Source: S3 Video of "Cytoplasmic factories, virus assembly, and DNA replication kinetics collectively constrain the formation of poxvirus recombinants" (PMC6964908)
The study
Poxviruses replicate their DNA in the cytoplasm, in structures called factories, each starting from a single infecting particle. The authors use live light microscopy and electron microscopy to follow factories in infected cells and ask what affects the mixing of DNA from different factories.

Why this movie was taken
It is the live part of an experiment in which the same cell was afterwards fixed and imaged by scanning electron microscopy. BSC40 cells making eGFP-cro, a green fluorescent protein that binds DNA, were infected with vaccinia virus (MOI 5) and filmed at 37 °C on a spinning disc confocal microscope. eGFP-cro is used to track the virus factories. There is one panel, shown in inverted grey, so darker appears to mean more signal. Frames are probably projections of z-stacks (101 slices in the related figure stills). The printed clock is hours:minutes after infection, from 03:48 to 04:45. Frame interval and scale are not given.

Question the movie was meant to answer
How do the factories in one infected cell move and change over about an hour, and how are they placed relative to each other?

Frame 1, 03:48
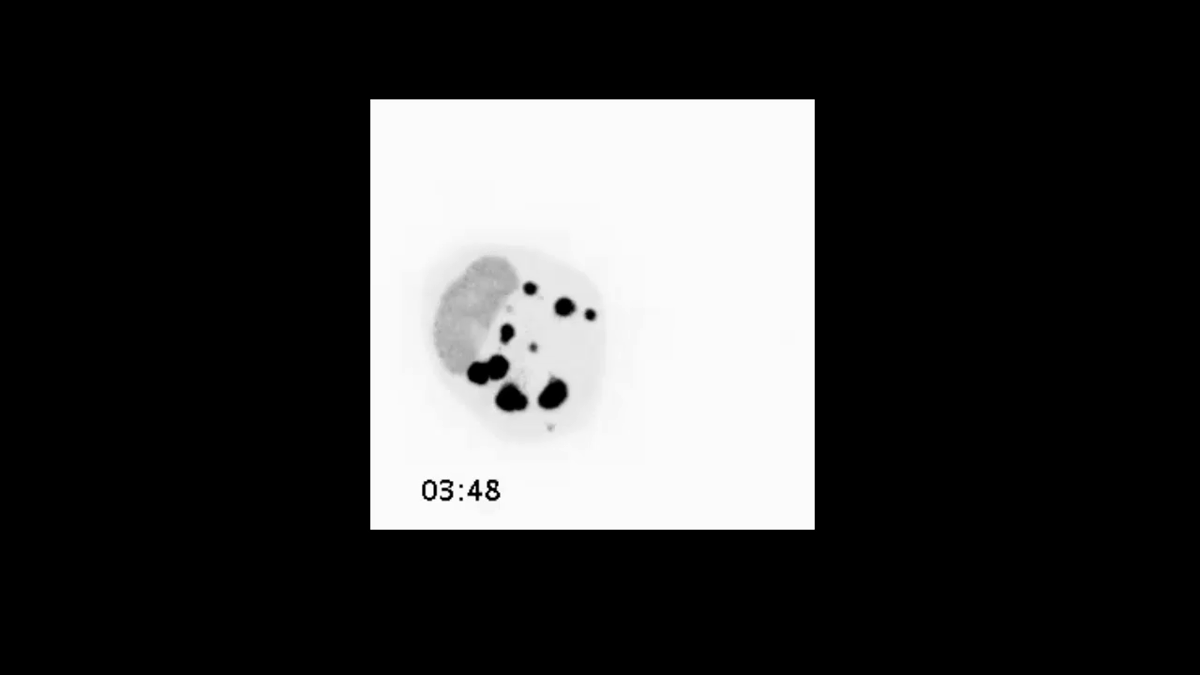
This BSC40 cell is about four hours into infection and is already running several separate sites of vaccinia DNA synthesis in its cytoplasm. Vaccinia brings its own replication and transcription enzymes, so each infecting genome can found a factory outside the nucleus. In other work, ER-derived membrane surrounds factories, which gradually move toward the nucleus and may fuse, although membranes can persist between their DNA (PMC4985154). Genomes from different particles can recombine only if their DNA meets, so the experiment asks whether neighbouring factories move, touch and truly merge.

eGFP-cro reports where DNA is concentrated. It binds the host chromatin weakly, marking the large nucleus, and labels about seven or eight compact factories far more intensely, as expected for densely packed viral DNA; their interiors are saturated, so DNA amounts cannot be compared. The factories differ greatly in size, probably because they started at different times or replicate at different rates, and a few faint specks may be younger factories or small DNA aggregates. The largest lie toward one end of the cell, where two abut beside the nucleus and another is bilobed, suggesting an earlier collision. In a projection, however, touching outlines could be factories stacked at different depths, and contact alone does not show that their DNA has mixed.

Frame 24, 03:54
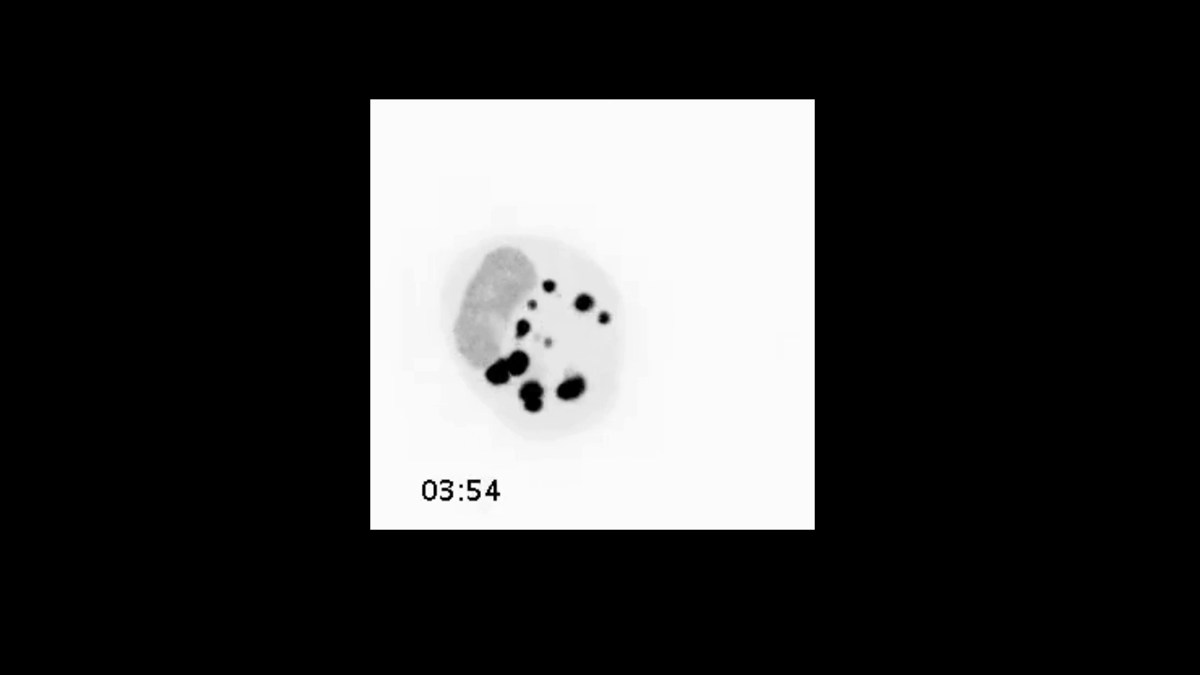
The factories keep their arrangement around the nucleus while individual ones turn and jostle, so contact is not quickly turning neighbours into one rounded body. Nucleus, factories and cell outline all shift together, by cell movement or stage drift, so only relative motion counts.

The clearest change is in the bilobed factory: its smaller lobe swings from the side facing the outer large factory to the side facing the cell edge, and the waist between the lobes sharpens. They are probably separate DNA masses that touch or are tethered, although the whole body could have turned. This weakens my earlier hint of a completed merger. Near the cell edge, a small factory swings partly around its larger neighbour without closing the gap. The pair beside the nucleus keeps its cleft, which would fit a barrier such as ER membrane, not visible here.

At 03:51 the bilobed, outer and larger edge factories all shrink together by a fifth to a third, while the pair beside the nucleus does not. DNA cannot plausibly be lost that fast, so this side of the cell has probably shifted out of the sampled depth. The same movement could explain the central speck nearly vanishing and returning, and a faint speck near the nucleus becoming distinct, though that one could be a young factory accumulating DNA.

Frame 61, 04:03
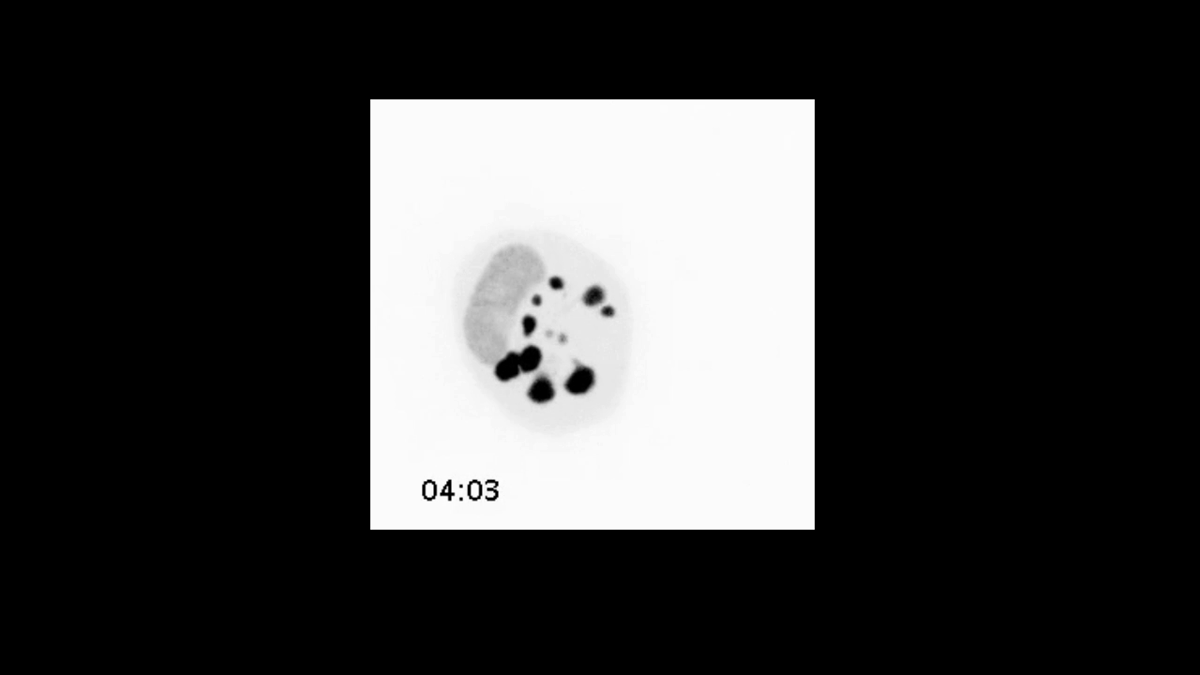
The bilobed factory has become one compact body, making it the first real candidate here for a merger, though not proof of one. It keeps its waist through 03:57. At 04:00 its larger lobe fades and looks mottled while the smaller stays dense, and by 04:03 there is a single broad mass with a faint cap. The lobes may have coalesced, or one may have rolled above the other so that they overlap in projection. The larger edge factory also shrinks by about a third and turns mottled at 04:00, and the central specks dim, whereas the outer large factory loses only about a tenth and the pair beside the nucleus nothing. Most of this recovers by 04:03, so a change in sampled depth probably contributes; this is not good evidence of DNA loss.

The pair beside the nucleus still keeps its cleft, so prolonged contact has not visibly erased the boundary there. Toward the cell edge, a small factory and its larger neighbour draw slightly closer but remain distinguishable, and a faint speck shows beside the gap between them at 04:00 only. It may be a third, small DNA mass. Whether the bilobed factory's waist returns will help separate fusion from rotation.

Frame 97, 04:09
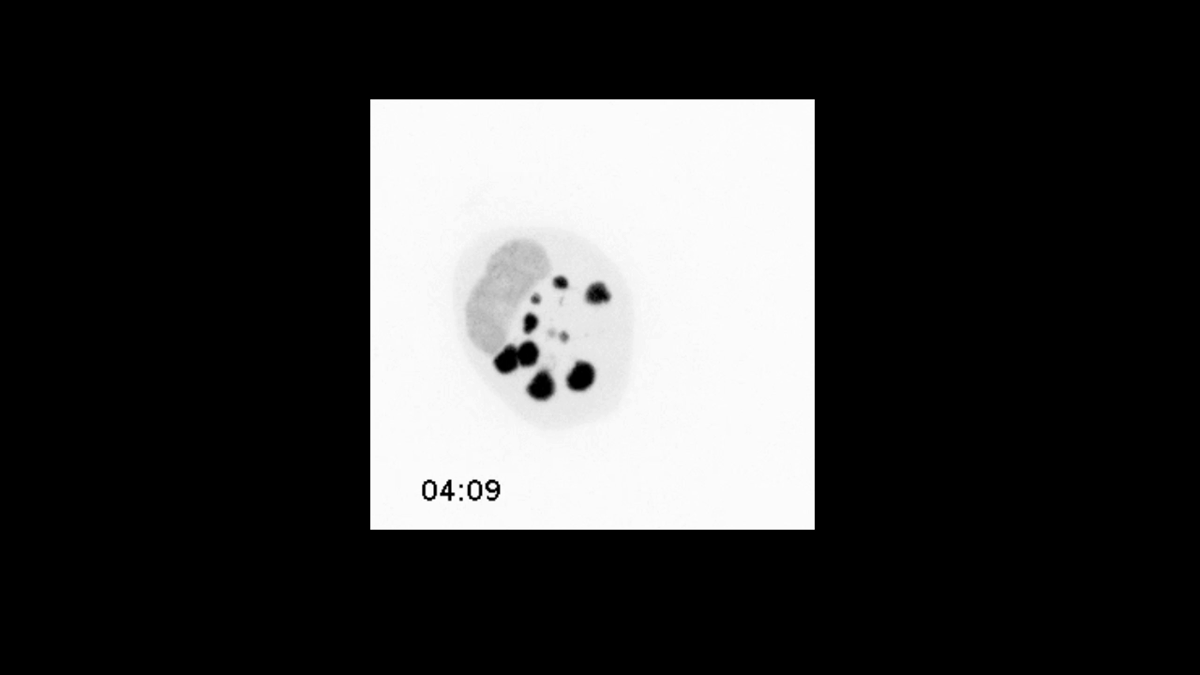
Near the cell edge, a small factory meets its larger neighbour, so this becomes the second candidate merger and the first contact here seen to form from two clearly separate DNA masses. A narrow gap parts them at 04:03. By 04:06 the small one touches its neighbour on the side facing the cell edge, and by 04:09 eGFP-cro marks one uneven body with a side bulge, covering nearly as much area as the two did apart. Contact took only minutes; microtubule-based transport or cytoplasmic jostling could have brought them together. At 04:06, however, the larger factory has faded strongly while the small one stays dense, so the two probably lay at different depths and part of the contact may be overlap in projection. The bulge suggests that the DNA has not fully blended.

The bilobed factory argues for caution: at 04:06 its smaller, dense lobe is distinct again on the peripheral side of a mottled larger one, then the body looks compact at 04:09. That weakens my fusion reading from 04:03 and favours rotation or changing overlap of two masses that persist. A pale speck sits beside the outer large factory at 04:06 only. The pair beside the nucleus still keeps its cleft.

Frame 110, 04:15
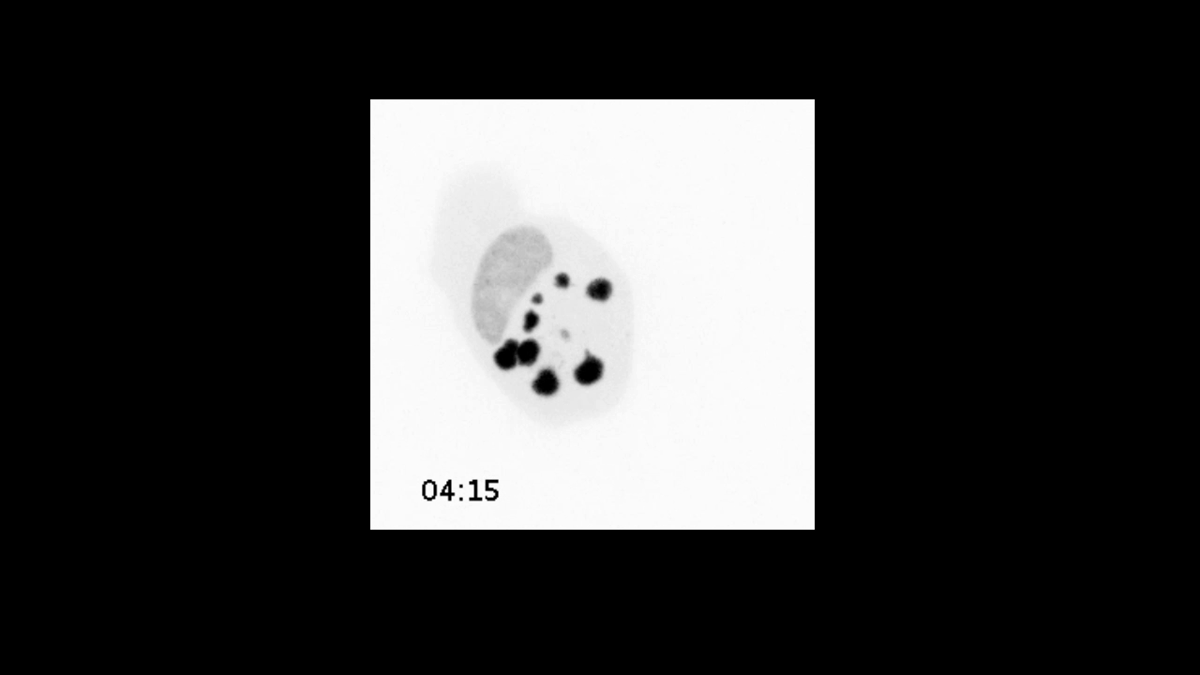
The infected cell extends a broad, thin process past the nucleus, while its factories mostly hold their places. Faint eGFP-cro spreads into it by 04:12 and farther by 04:15, when the cell covers about a fifth more area than at 04:09; the nucleus shifts that way relative to the factories and loses its outer notch. Vaccinia makes other cells contract and bleb within a few hours of infection (PMC5425256), so a large bleb or a spreading lamella is likely, though a neighbouring cell entering the field is possible.

The edge pair remains a merger candidate. It is uneven at 04:12, with a faint speck just beside it, but forms one rounded body at 04:15. That body covers about as much area as the two did apart, which favours joining over one hiding behind the other; fluctuating depth and saturation keep this weak. The formerly bilobed factory dims at 04:12 and recovers, but shows no separate dense lobe, making fusion somewhat more plausible again.

The outer large factory regains the narrow point toward the cell centre that it showed until 04:06, probably DNA drawn out by cytoplasmic forces or a small adjoining mass. Beside the nucleus, one partner shows a clearer second lobe, yet the pair's cleft persists.

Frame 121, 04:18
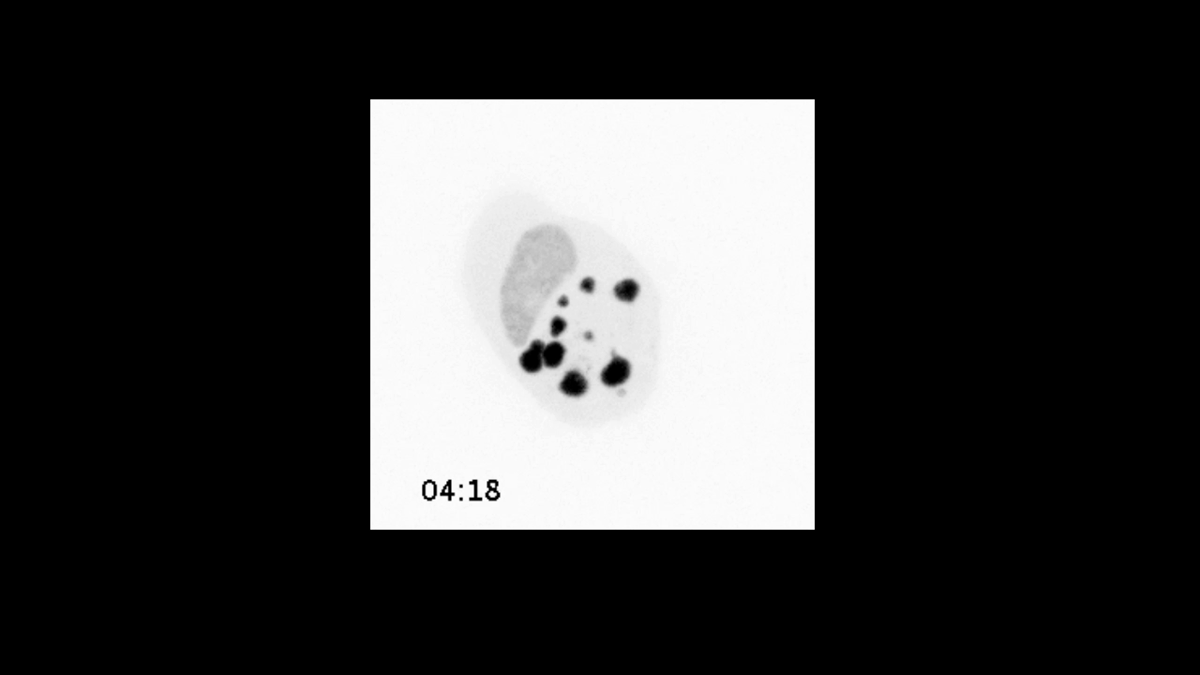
The infected cell draws its thin process back toward the nucleus while its factories hold almost the same spacing, so cell shape is changing faster than factory arrangement. The process travels with the cell and shortens, which favours a reversible protrusion of this cell over a neighbour entering. The nucleus keeps its size, with a tapered end toward the factory pair. Nucleus and factories shift together by about a fifth of the nucleus's length, so this is cell movement or stage drift, not factory transport.

The edge pair stays one rounded body, and the formerly bilobed factory loses its taper without showing a second lobe. Both remain merger candidates, but their DNA could still be separate inside these outlines. Beside the nucleus, the cleft persists, and one partner's smaller lobe looks paler and more distinct, so contact there still has not produced blending.

The outer large factory keeps its point, now fainter. A pale speck appears on its peripheral side, as one did briefly at 04:06; it could be a young factory, a DNA fragment or something moving into the sampled depth.

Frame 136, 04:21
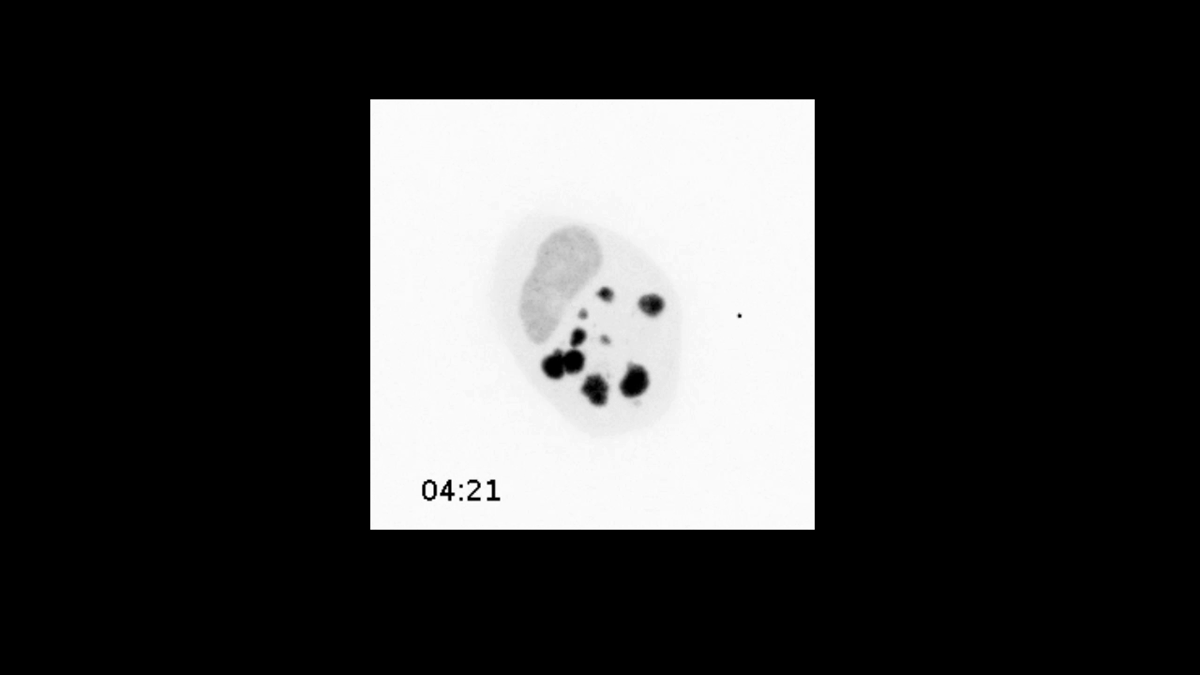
The formerly bilobed factory opens into two lobes again, so the rounded body at 04:15 and 04:18 was probably two DNA masses overlapping in depth, and my note that fusion had become more plausible looks wrong. A dense lower lobe now sits beneath a larger, mottled one, much as at 04:06. The two stay together but keep separate shapes, as expected if something such as ER membrane or the stiffness of packed DNA limits blending.

Beside the nucleus, the pair presses closer: its cleft shrinks to notches, and one partner's small lobe mostly disappears behind or into it. A tapered factory nearby now almost touches the other partner, so a cluster of three may be forming. Given the bilobed factory's behaviour, none of this yet shows mixing. The edge pair stays one rounded body.

The cell's process retracts further and the nucleus regains its outer indentation, so the nuclear deformation is reversible. The peripheral speck fades, leaving a young factory unconfirmed.

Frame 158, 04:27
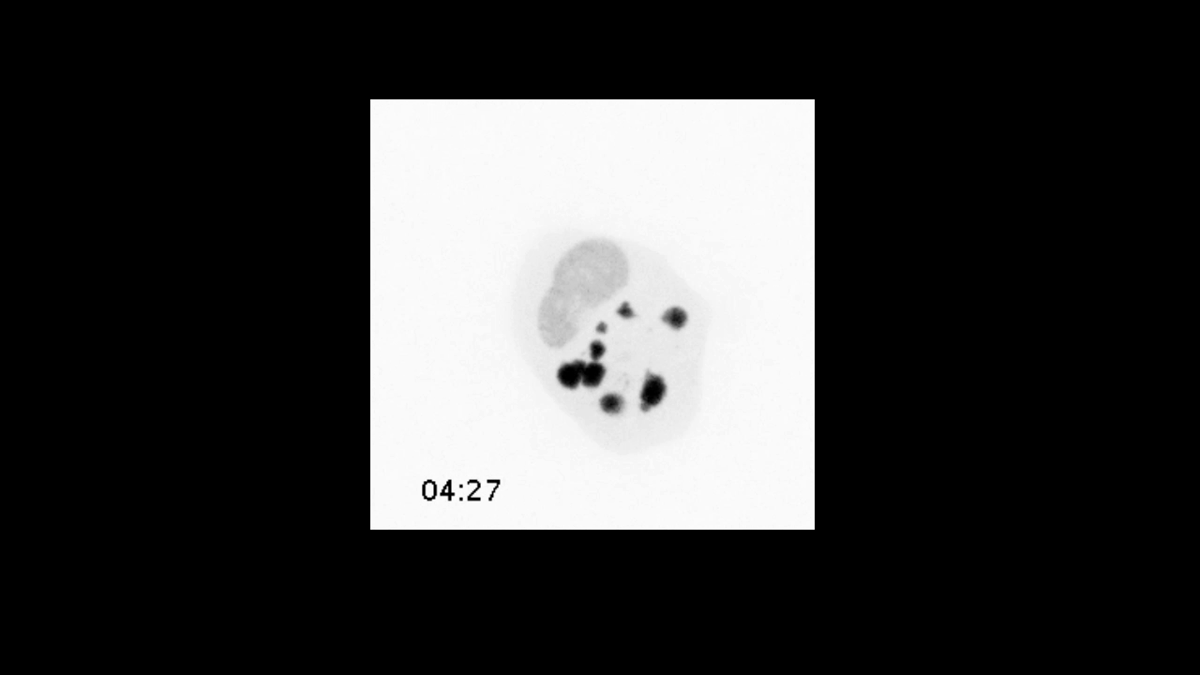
The factories keep jostling and deforming without clear coalescence, and a small DNA mass now appears to dock on the outer large factory. The faint speck on that factory's peripheral side sits at its margin by 04:24 and forms a paler attached lobe by 04:27, so calling it faded at 04:21 was probably premature. The lobe stays distinct, which suggests contact without blending, although overlap in depth is possible.

The formerly bilobed factory closes into one mottled body by 04:24, then looks smaller and paler by 04:27. Such rapid shrinkage is more likely rotation or a shift out of the sampled depth than DNA loss, which could also explain why the central speck disappears.

Beside the nucleus, the small lobe now bridges the pair on its nuclear side while a cleft remains opposite; the tapered factory makes only narrow contact. The edge pair stays single. The nucleus bends more sharply and the cell margin beyond the edge pair becomes angular, so cell remodelling continues and probably helps shift the factories.

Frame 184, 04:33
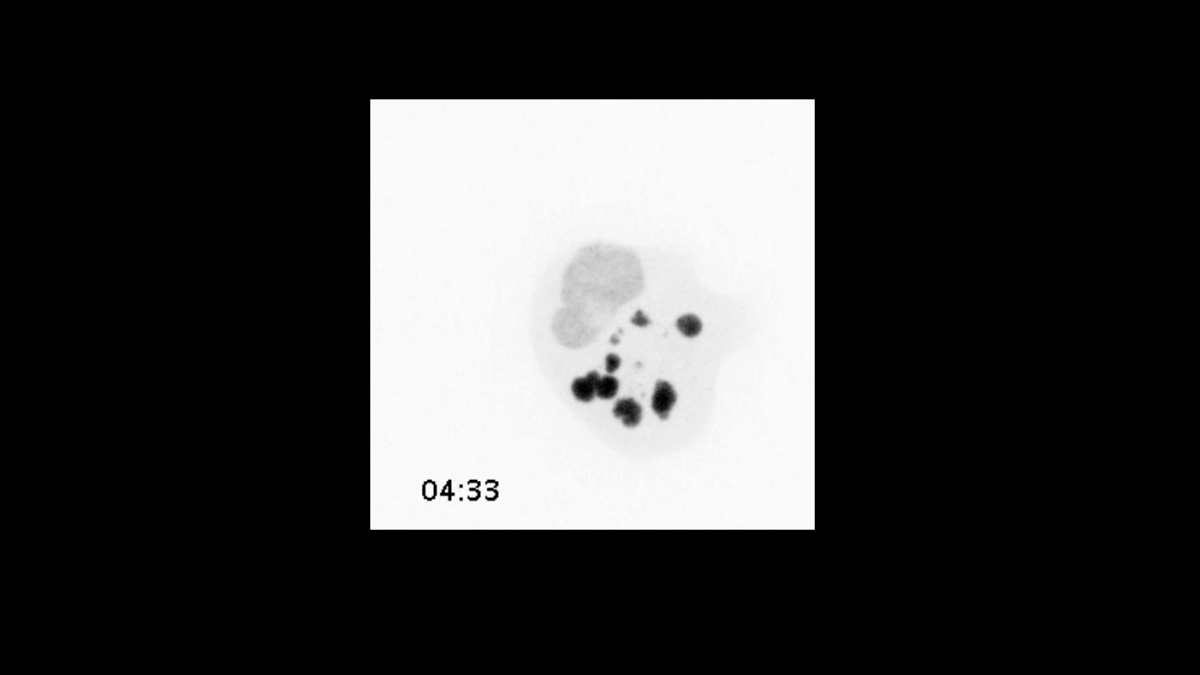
The factories keep their separate masses as the cell pushes out a new protrusion. The formerly bilobed factory regains its size and density by 04:30 with a small bump on its peripheral side, and by 04:33 a notch divides it into two lobes. This supports rotation or a depth shift behind the 04:27 shrinkage, and again argues against completed fusion. The small mass docked on the outer large factory blends into its outline at 04:30, then reappears as a paler lobe, so it has probably not been absorbed. Beside the nucleus, the pair's cleft persists.

The speck nearest the nucleus resolves into two fainter dots, either fragmentation or two small DNA masses turning apart. The central speck returns, as expected from movement in depth.

Beyond the edge pair, which stays single and rounded, the angular margin becomes a broad, thin process. The nucleus pinches into a larger and a smaller lobe, probably squeezed or pulled by cytoskeletal remodelling; this is not evidence of division.

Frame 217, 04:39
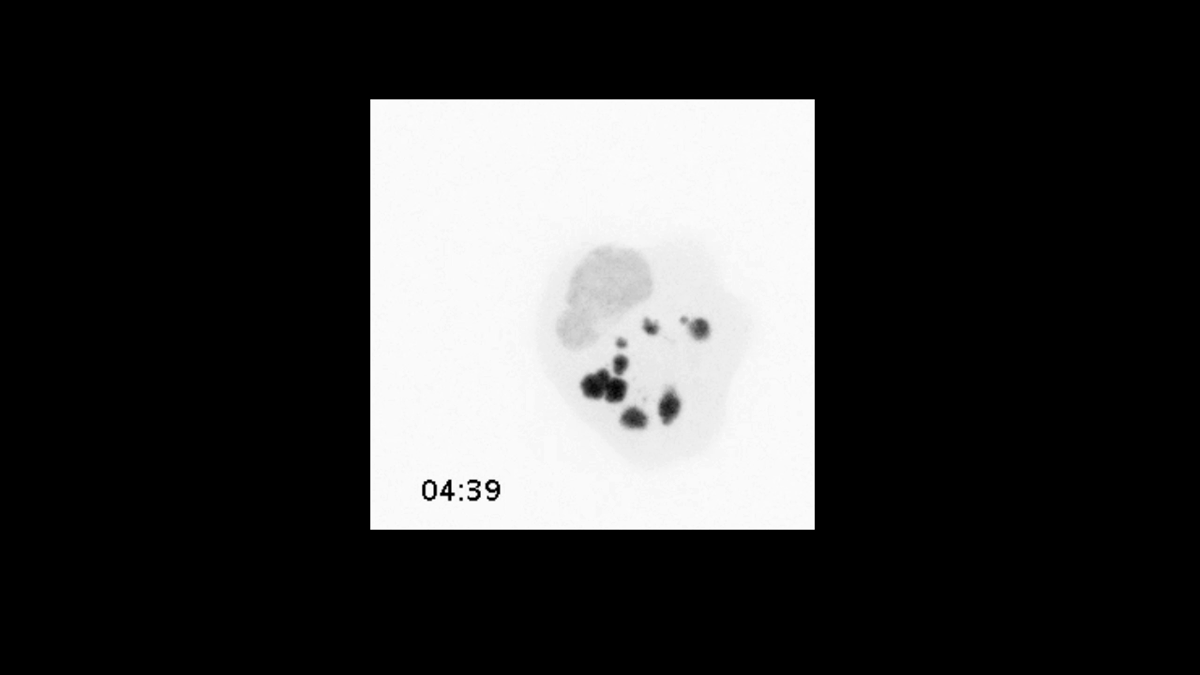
A small DNA mass appears against the edge factory after some 24 minutes in which eGFP-cro showed one rounded body, but it is too slight to be the whole factory that arrived at 04:09. The factory bulges on its nuclear-facing side at 04:36, and by 04:39 a small, paler mass sits just off that side, nearly separate. Its signal is far below that of the incoming small factory, even allowing for the general fading. It may be a shed fragment, a part of the newcomer that never blended, or a third small mass such as the speck seen beside the pair at 04:00 and 04:12. The edge merger therefore stays possible and unproven.

The bilobed, outer and edge factories all shrink and pale together at 04:36, and the outer and edge ones further at 04:39, while the pair beside the nucleus keeps its size. This again points to sampled depth, so the bilobed factory's compact outline is not evidence of fusion, nor the outer factory's pale taper of stretching. Beside the nucleus, the pair's small lobe is obscured and then distinct again, while the two nearby dots become one, by contact or overlap.

A faint thread runs from the small factory beside the nucleus's larger lobe toward the edge factory by 04:39, possibly drawn-out DNA. The cell margin fills out beside its new process, and the nucleus stays pinched, so remodelling probably continues.

